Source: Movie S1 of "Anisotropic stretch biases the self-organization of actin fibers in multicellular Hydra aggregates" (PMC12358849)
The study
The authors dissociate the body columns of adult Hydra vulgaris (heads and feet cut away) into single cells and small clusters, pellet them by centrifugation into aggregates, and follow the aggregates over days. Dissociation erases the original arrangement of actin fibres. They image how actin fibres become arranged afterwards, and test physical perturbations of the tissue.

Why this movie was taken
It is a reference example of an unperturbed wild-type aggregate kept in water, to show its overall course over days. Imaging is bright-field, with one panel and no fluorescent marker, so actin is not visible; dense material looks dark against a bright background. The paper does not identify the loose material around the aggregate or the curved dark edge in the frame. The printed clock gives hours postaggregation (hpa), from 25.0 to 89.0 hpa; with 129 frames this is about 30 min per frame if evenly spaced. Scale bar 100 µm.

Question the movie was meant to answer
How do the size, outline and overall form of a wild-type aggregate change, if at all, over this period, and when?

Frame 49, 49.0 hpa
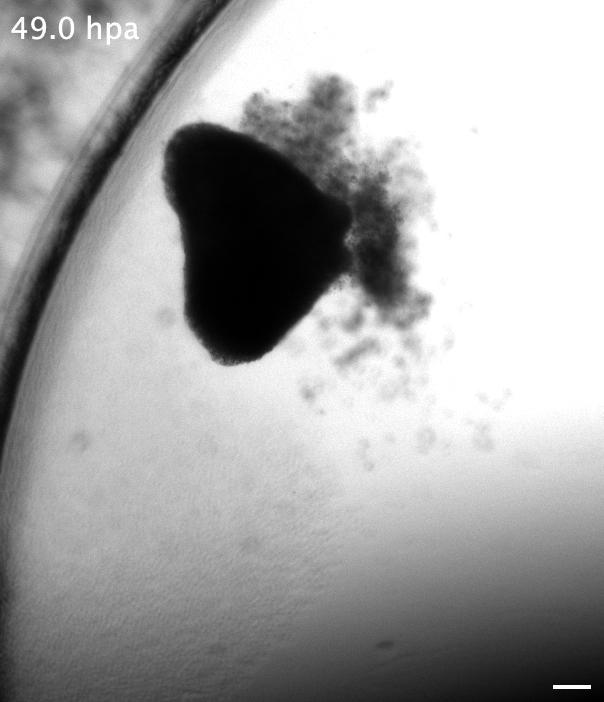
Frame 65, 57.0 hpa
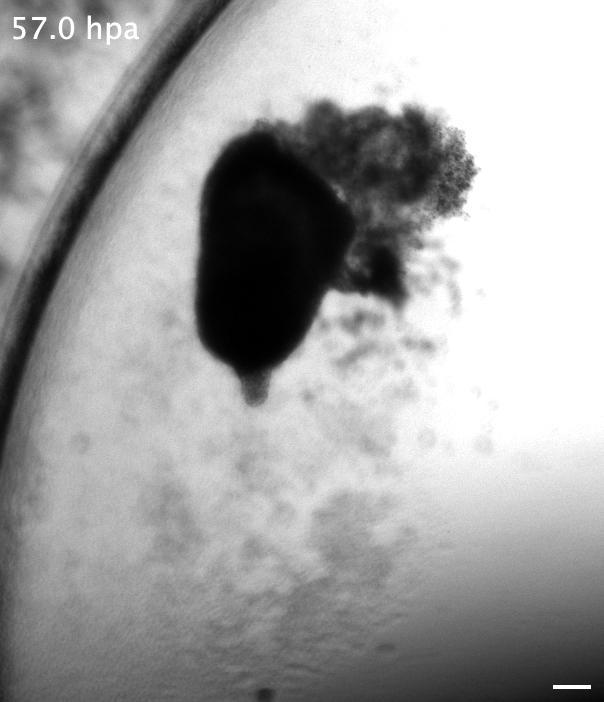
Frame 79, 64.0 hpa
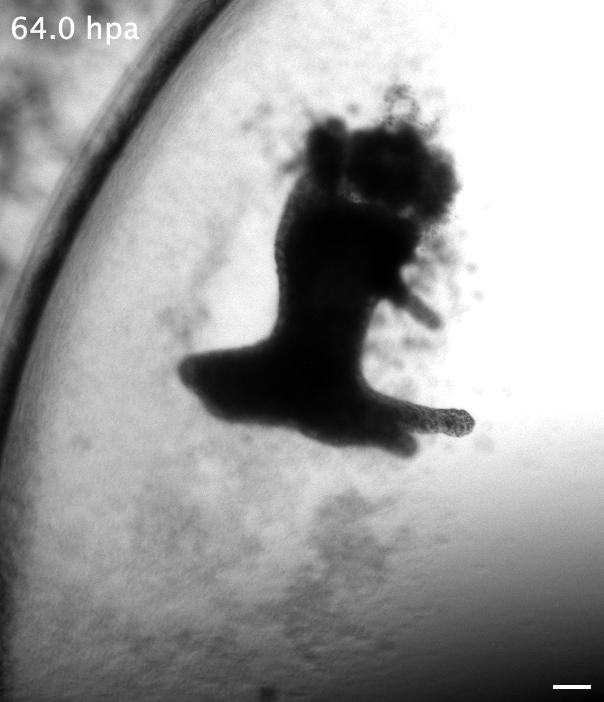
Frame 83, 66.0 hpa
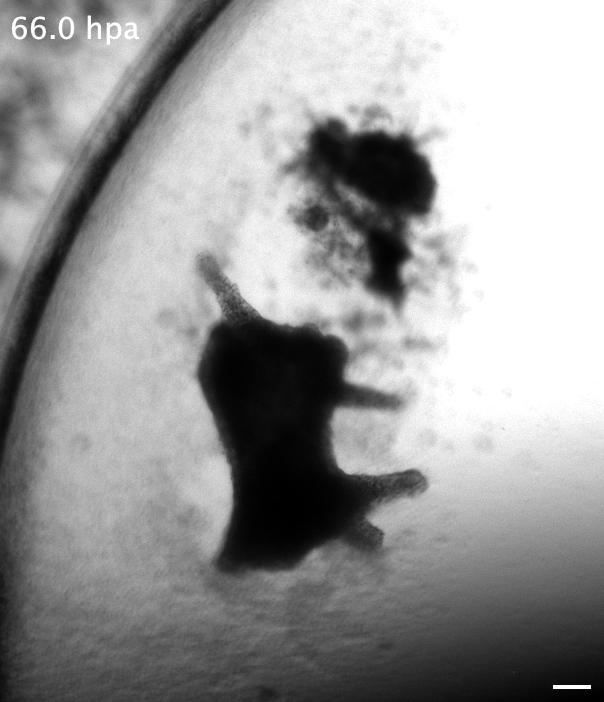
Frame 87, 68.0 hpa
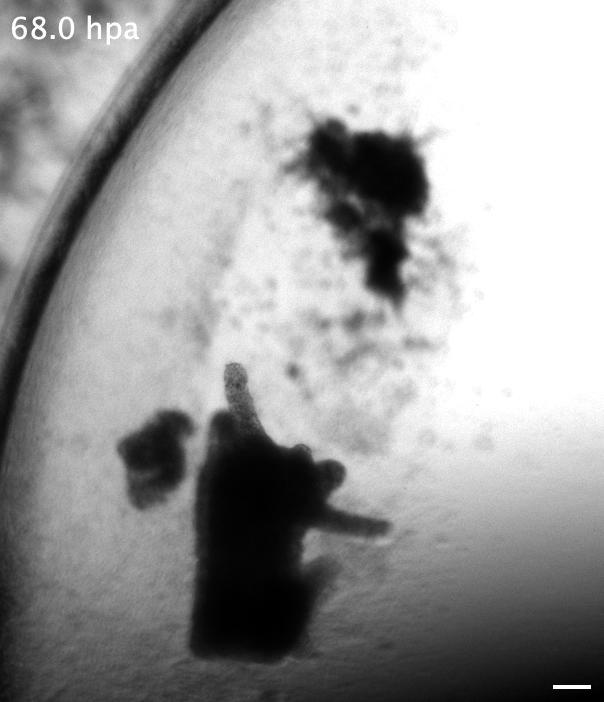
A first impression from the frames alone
A compact sac becomes a branched column with formed processes within about half an hour. Seen: at 59.5 hpa the body is a barrel with one nub at each end. Between 60.5 and 61 hpa it reorients and shows a column, a thick arm and two slender processes, with a flank process by 61.5 hpa. Known from these frames: the first nub took hours to reach under 100 µm, so growth alone is an unlikely explanation. Inference: outgrowths built earlier were folded, contracted or turned out of view, and the new step is a mechanical or neuromuscular switch, such as first coordinated lengthwise contraction or relaxation, that unfolds them. If so, the visible date of 'axis formation' lags the real patterning by hours.

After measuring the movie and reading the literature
Hydra lump appears to branch in half an hour
In one movie, a lump of reassembled Hydra tissue seems to become a branched animal within half an hour, but one of the four branches had already grown and two others have likely forerunners, so much of the change is probably the body turning and stretching rather than new growth.

The first reader saw a barrel-shaped Hydra aggregate become a branched column in half an hour and proposed that hidden outgrowths were unfolded by a mechanical or neuromuscular switch. The test that would decide this, a second view or 3D at minutes per frame, does not exist in these files, and the body is too opaque to show folded parts. This is one event in one aggregate.

The jump is real. Between 60.5 and 61.0 hpa length goes from 582 to 772 um and solidity from 0.94 to 0.84; the change in aspect ratio exceeds all 19 earlier steps from 51 hpa. The stage did not move and the clock does not skip. Debris inflates the size in the next frames.

Of the four outgrowths named as new, one was measured beforehand: the lower slender process, 67 um at 54.5 and 109 um at 59.5 hpa, hidden at 60.5, then 128 um at 61.0. Two more have likely forerunners by eye, a shoulder and a flank nub. The second slender process has none that is certain. The process tip also swings from one side of the body centre to the other between 59.0 and 59.5 hpa, and the elongated form reverses at 67.0 and 73.5 hpa. A roll or reorientation plus reversible lengthening is therefore the best account, at about 70%.

Several measurements limit it. The lower process is longer in all six frames after the jump than in all twelve before. The thick arm was at most a low bulge of 40 um at 60.5 hpa. The new aspect ratio had not been reached before. Some true extension is likely.

A switch first acting at 60.5 hpa is not supported: aspect-ratio steps already grow from about 57 hpa, and a large one occurs at 51 hpa. Muscle, pressure and debris as causes are untested.

In the threaded and sausage movies processes emerge over hours without such a jump, but both are perturbed; the agarose and light-sheet movies cannot test it.

The source paper says protrusions and tentacles appear after a few days and notes rotation of confined aggregates. Fig. 2 ends before this event and Fig. S5 gives end points. The nearest paper opened describes transient contractions and alignment with the imaging plane in fragments. What remains is a modest caution: a single view can misdate when a process forms.

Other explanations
1. Neuromuscular switch at 60.5 hpa (about 15%). For: the step is larger than any of the 19 before it; aspect-ratio steps stay large later (maximum 0.42-0.54 over 64.5-69 hpa). Against: steps rise before it, median 0.03-0.04 in 8 steps over 53-57 hpa, about 0.10 in 3 steps over 57-58.5 and 0.13-0.17 in 4 steps over 58.5-60.5 hpa, and a 0.18 step occurs at 51.0-51.5 hpa, so 60.5 is not a first onset. Untested: no calcium or nerve signal.
2. Real extension of processes, especially the thick arm and second slender process, as the main change (about 15%). For: points (a) and (b) of the observation. Against: projected area unchanged after detachment; the measured process was 109 um 1.5 h earlier; reversal.
3. Debris pull or release: a possible contributor, not given a share. The body moves onto the debris at 61.0 and leaves by about 65 hpa, but the elongated form persists afterwards.
4. Debris overlap in segmentation: contributes to size in frames 73-78 only; the arm and processes are visible by eye.
5. Stage shift or clock gap: excluded.

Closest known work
Nearest opened: PMC11925399 (passages), regenerating fragments: large-scale coordinated contractions transiently distort the tissue along the ectodermal fibres, and elongated tissue 'often aligns parallel to the imaging plane'. Same: transient deformation and reorientation can change the visible outline. Differs: fragments with inherited fibres, fluorescence, no branched aggregate. What is left as new: one timed example in an aggregate, with one process measured before and after.
PMC12358849 (source, opened in part): same movie; protrusions and rotation mentioned, not this event.
PMC12286253 (opened in passages): inflation-burst cycles in spheroids and their change at about 18 h; volume, not this event.
PMC11452936 (opened in passages): contraction-burst circuit during foot regeneration; bears only on the switch rival.
PMC8872179, PMC11740953: search-result openings only. Title searches for papers on neural reassembly and on aggregate self-organisation did not return them, so absence from print is not claimed.

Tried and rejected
Width-limited process profile: cut the process short. Opening residue: under-measured and caught debris. First rolling run: no output, redone. High gain to see folding inside the body: too opaque. My earlier claim that process length is continuous across the jump (112 to 122 um) is narrowed: it holds for 59.5 against 61.0 hpa (109 and 128 um, medians) but later frames are longer than all earlier ones. My earlier worry that S8 masks split at the waist was tested and dropped. Lower-process lengths in frames 75-78 vary widely with threshold (up to 84-241 um) and are used only as medians.

